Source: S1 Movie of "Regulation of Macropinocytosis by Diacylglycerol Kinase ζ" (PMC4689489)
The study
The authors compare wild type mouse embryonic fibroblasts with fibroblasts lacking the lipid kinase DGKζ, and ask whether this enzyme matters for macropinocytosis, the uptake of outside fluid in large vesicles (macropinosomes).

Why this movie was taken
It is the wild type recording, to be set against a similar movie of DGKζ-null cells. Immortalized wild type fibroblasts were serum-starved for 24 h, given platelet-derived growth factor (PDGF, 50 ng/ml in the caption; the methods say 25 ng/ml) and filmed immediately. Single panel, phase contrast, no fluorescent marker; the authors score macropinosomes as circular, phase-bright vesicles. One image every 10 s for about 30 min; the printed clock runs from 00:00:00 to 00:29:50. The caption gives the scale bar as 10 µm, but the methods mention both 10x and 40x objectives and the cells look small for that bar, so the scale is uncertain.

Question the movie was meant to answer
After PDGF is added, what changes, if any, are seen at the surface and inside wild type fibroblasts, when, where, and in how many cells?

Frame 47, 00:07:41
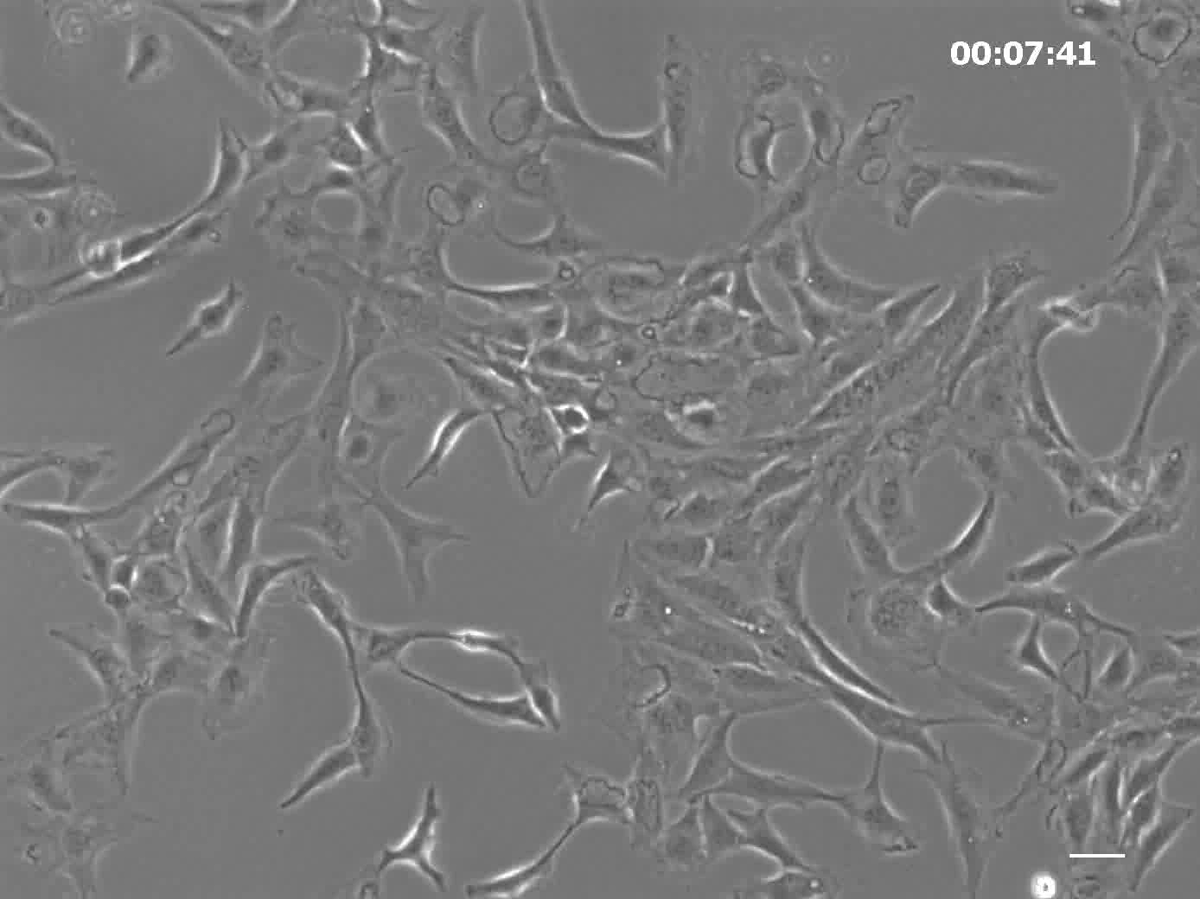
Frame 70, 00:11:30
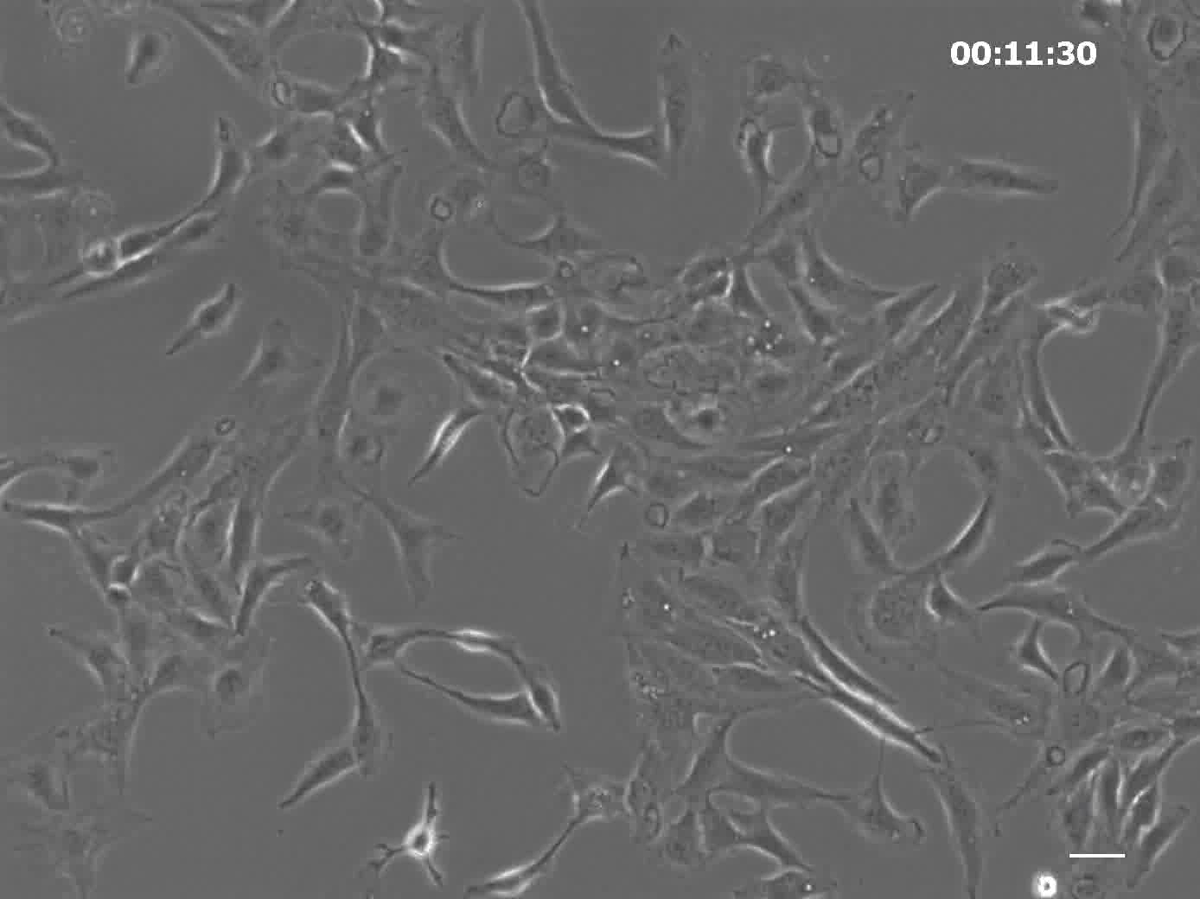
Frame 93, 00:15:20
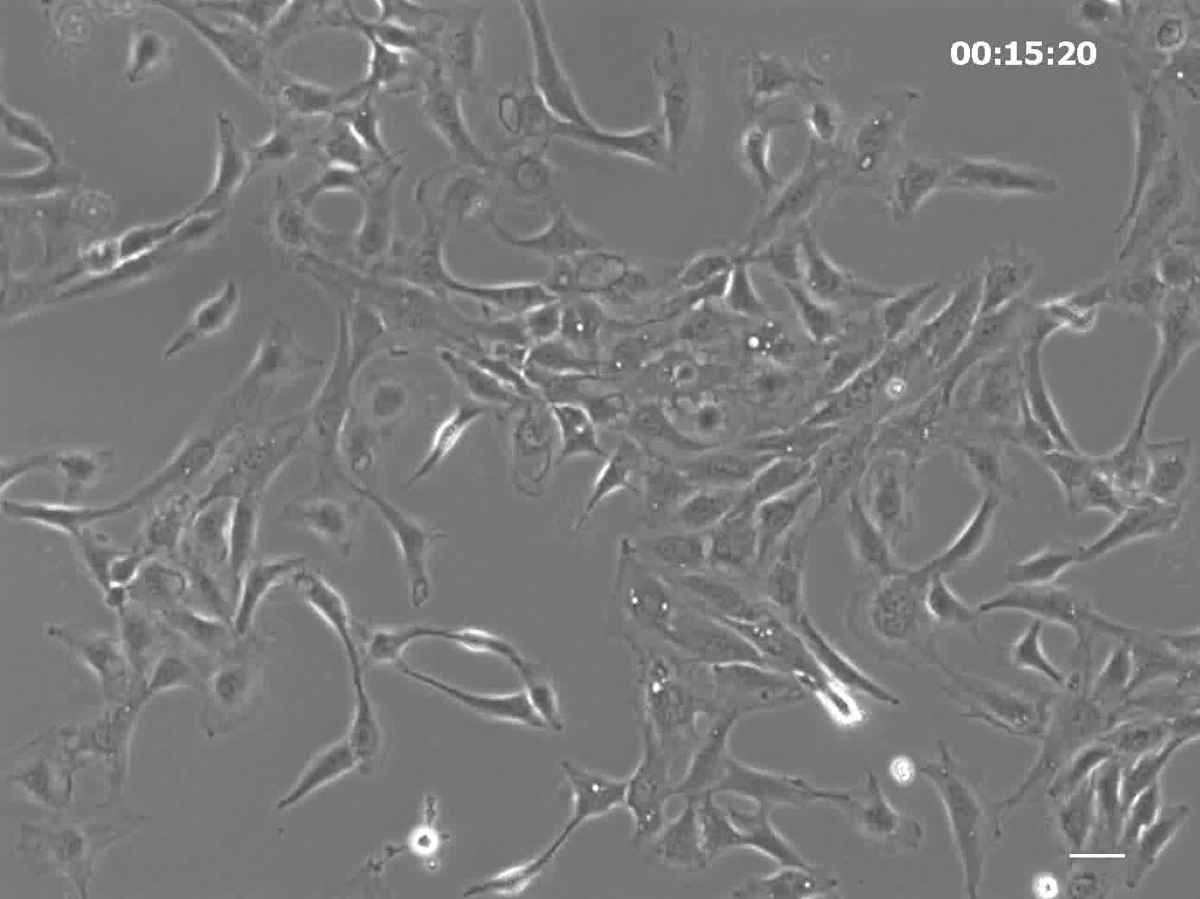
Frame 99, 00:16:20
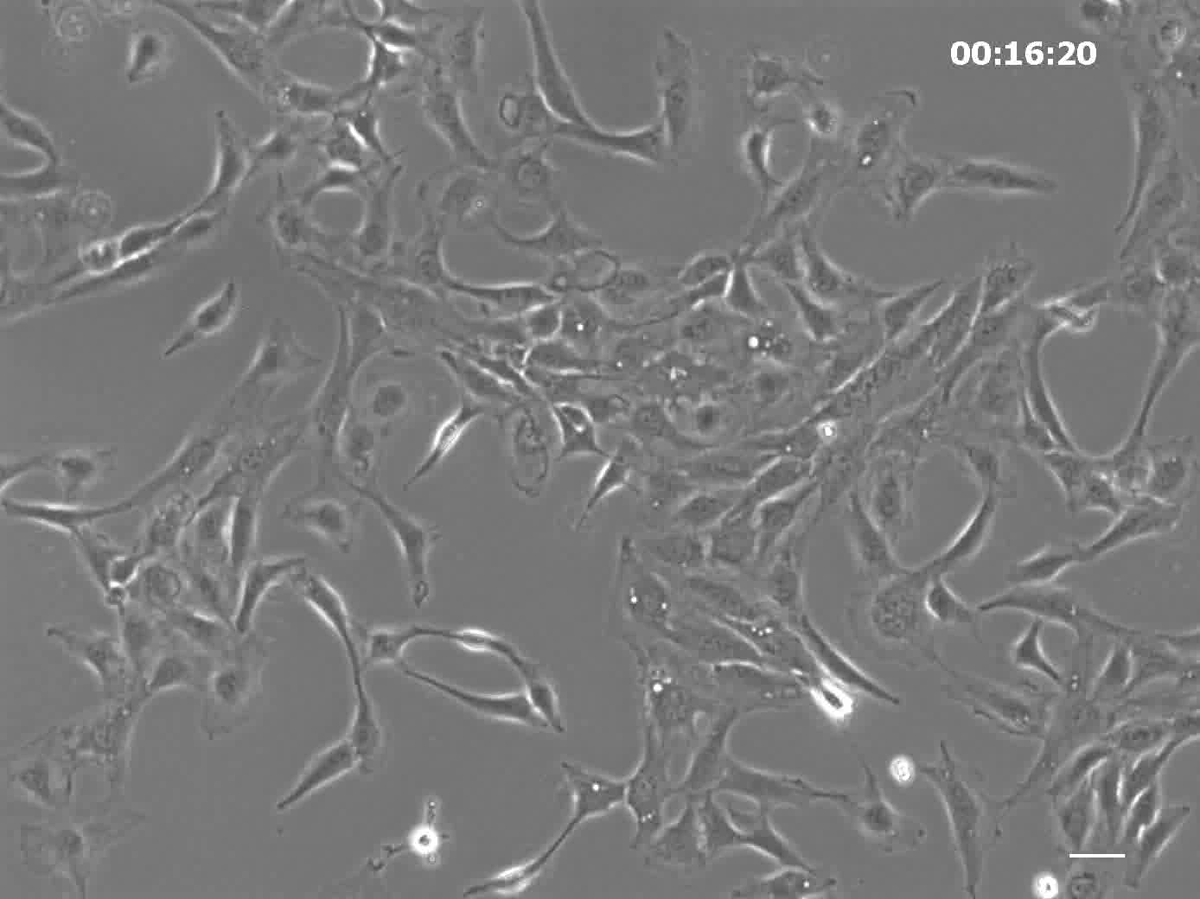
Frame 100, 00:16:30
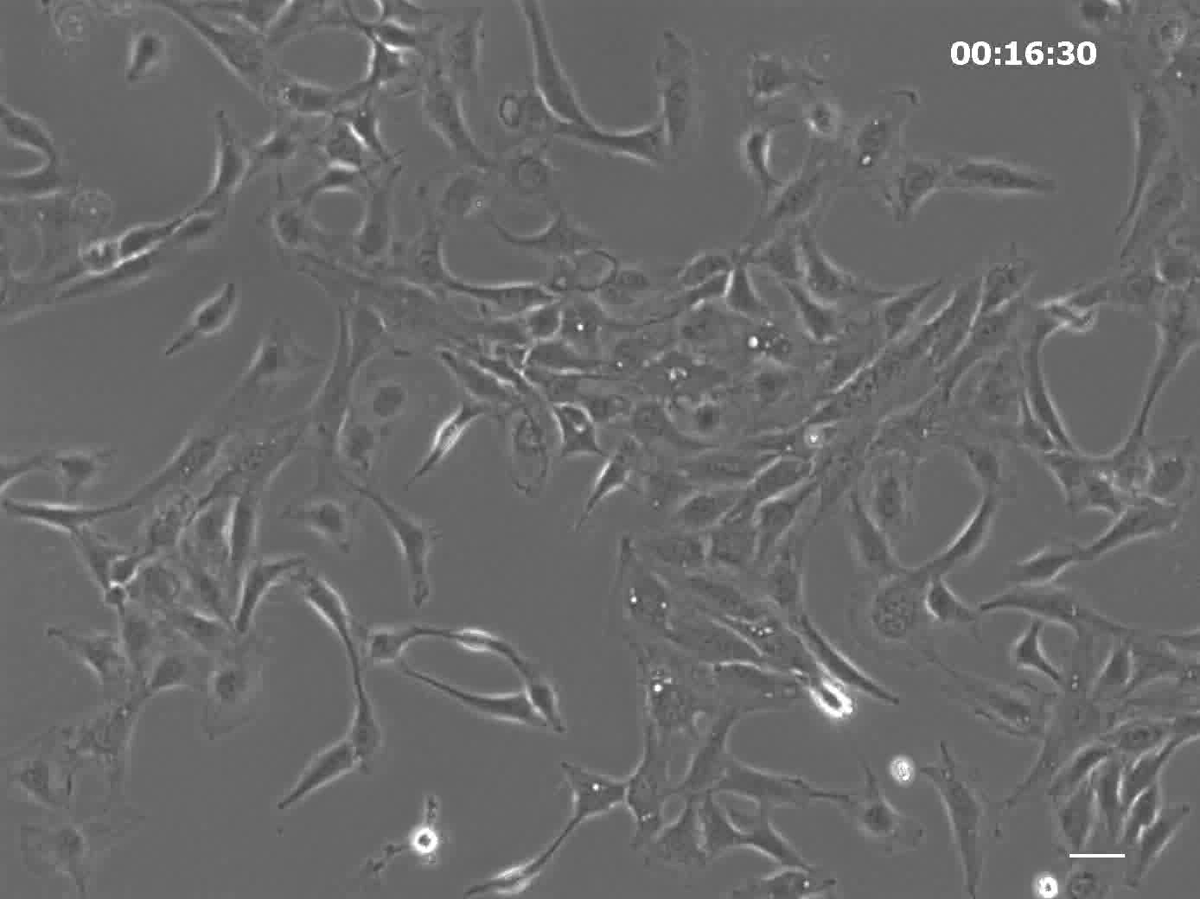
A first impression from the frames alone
A circular ruffle sheds several vesicles along its rim before it has closed, and only one of them grows large. Seen: a bright vesicle sits at the edge of the ring by about 9:20-10:11, while the ring is still open. By 11:00-11:50 a loose group of small vesicles outlines the vanished ring. One then brightens about fivefold by 15:20 and the others stay small. A purse-string closure should leave one central vesicle. Inference: sealing may occur at several points along the ruffle wall, and one compartment then gains volume, either by fusing with unseen small vesicles or because it is still open to medium. Macropinosomes budding from a ruffled area in groups is known in macrophages. The rim position and the winner-takes-most growth are the parts worth a second look.

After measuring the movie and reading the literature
Shrinking membrane ring drops vesicles, then closes
In three of six membrane rings examined on growth-factor-treated fibroblasts, vesicles appeared outside the ring while it was still open, and in the ring under study the one large vesicle formed last, where the ring finally closed, rather than by one early vesicle outgrowing the others.

Limits first. Nothing here shows that any bright spot is sealed: there is no fluid marker, no 3D view, no interval under 10 s and no usable negative control (the DGKζ-null movie resolves no ring). The mechanism is untested.

After PDGF, fibroblasts raise ring-shaped ruffles that contract and trap medium in macropinosomes. The first reader proposed that one ring shed vesicles along its rim before closing, and that one of them won the growth. The first half holds; the second needs correcting.

From frame 50 to 65 the ring's traced area falls from 1128 to 197 px2, lopsidedly: the right edge retreats 24 px and the top 13, the left and bottom 4 each. A faint vesicle appears at frames 51-52 and later fades. Three persistent ones follow at 57, 61-63 and 63-66, each 5-11 px outside the current contour and towards a retreating edge. The traced wall had crossed two of the three sites; it only neared the third.

The large vesicle is different. Its site stays inside the ring up to the last trace, and it appears at frames 68-69, after the ring has all but vanished. A bright crescent in a faint loop fills and rounds up. Its signal rises from 67 to 695 by frame 84; one early vesicle stays at 117-175, while another rises threefold before levelling. It is best read as the residual cup, where a purse string would put it, though a further small vesicle appears at about the same time. Filling, fusion and focus cannot be separated.

Vesicles before closure were seen in 3 of 6 rings: this one and both rings of S2. One more is equivocal, two show none. Larger closure vesicles fit 2 of the 3 shedding rings: here and in the right-hand S2 ring, where two large ones form (430-577 and 104-308 against 50-77). In the left-hand S2 ring the first vesicle is brighter than the last. I make no size rule.

The paper's Fig 1A already pictures an early vesicle beside an open ruffle and two later ones, without discussing order in the text read; Fig 2 adds no sequence. The nearest known result is in Dictyostelium, where cups pinch off vesicles in series, generally ending with closure at the lip. Macrophage ruffle areas often make several, and dorsal ruffles one or more at collapse. What is left as new is small: the measured position of three early vesicles at or behind the retreating wall of one fibroblast dorsal ring.

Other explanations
1. Winner-takes-most growth among equivalent rim vesicles (first reader): about 10%. V5 is not an early rim vesicle and begins differently. V4's threefold rise shows that early vesicles can brighten too. 2. Single purse-string closure with one central vesicle: rejected as the whole account of ring A and both S2 rings; adequate for ring E. 3. Debris or vesicles already present in another plane: about 5%. No compact spot at V2 or V4 before birth; both then stay about 17-20 min with slow drift. 4. Bright ruffle folds, not sealed vesicles: possible for V1 and V3, unlikely for V2, V4, V5, which outlast the ring by many minutes. 5. Exposure flicker or codec blocks: normalised per frame, and V2 in the same crop stays flat while V5 rises; blocks limit fine shape. 6. Several small independent ruffles in one area, as described in macrophages (PMC8355319): about 15-20%, not excluded in phase contrast; the S2 right-hand ruffle does have side folds.

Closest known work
Nearest: PMC7614961 (Dictyostelium light-sheet, opened in part): a cup can pinch off a macropinosome near its base while its domain persists and yields more, the series generally ending with closure at the lip; lobed cups release several almost at once. Same: serial vesicles, then terminal closure. Differs: amoeba, base pinching in deep cups. PMC4689489 (source, opened): Fig 1A pictures an early vesicle by an open ruffle and two later ones. PMC8355319 (macrophages, passages): a single ruffle area frequently gives multiple macropinosomes, from smaller extensions fusing near the base of larger ruffles. PMC5481797 (circular dorsal ruffles, passages): one or more macropinosomes form at final collapse. PMC7616836, PMC8203412, PMC4179697: search openings only. Left as new: the measured position of early vesicles relative to a contracting fibroblast dorsal ring, in one ring (three vesicles).

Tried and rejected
First ring trace collapsed to its minimum radius in f48-56; redone, and frames before f50 dropped. Ring B spot at (643,364) tested as an early vesicle: it sharpens at f84-90 (peak 1.9 to 3.8), before the closure pair, near the rim of about f60, but a bright streak is already there and the wall had left long before, so it is counted as equivocal. The idea that the last vesicle is always the largest was dropped after a check. Crop at (580,326) was a single-vesicle event. Crops near (380,80) and (605,450) showed no clear shedding ring. S2 crop (540-660,350-450) missed its ring and is not counted. Null comparison rejected as a test. No significance test of clustering: 105 births by the loose detector, but births are expected near ruffles.

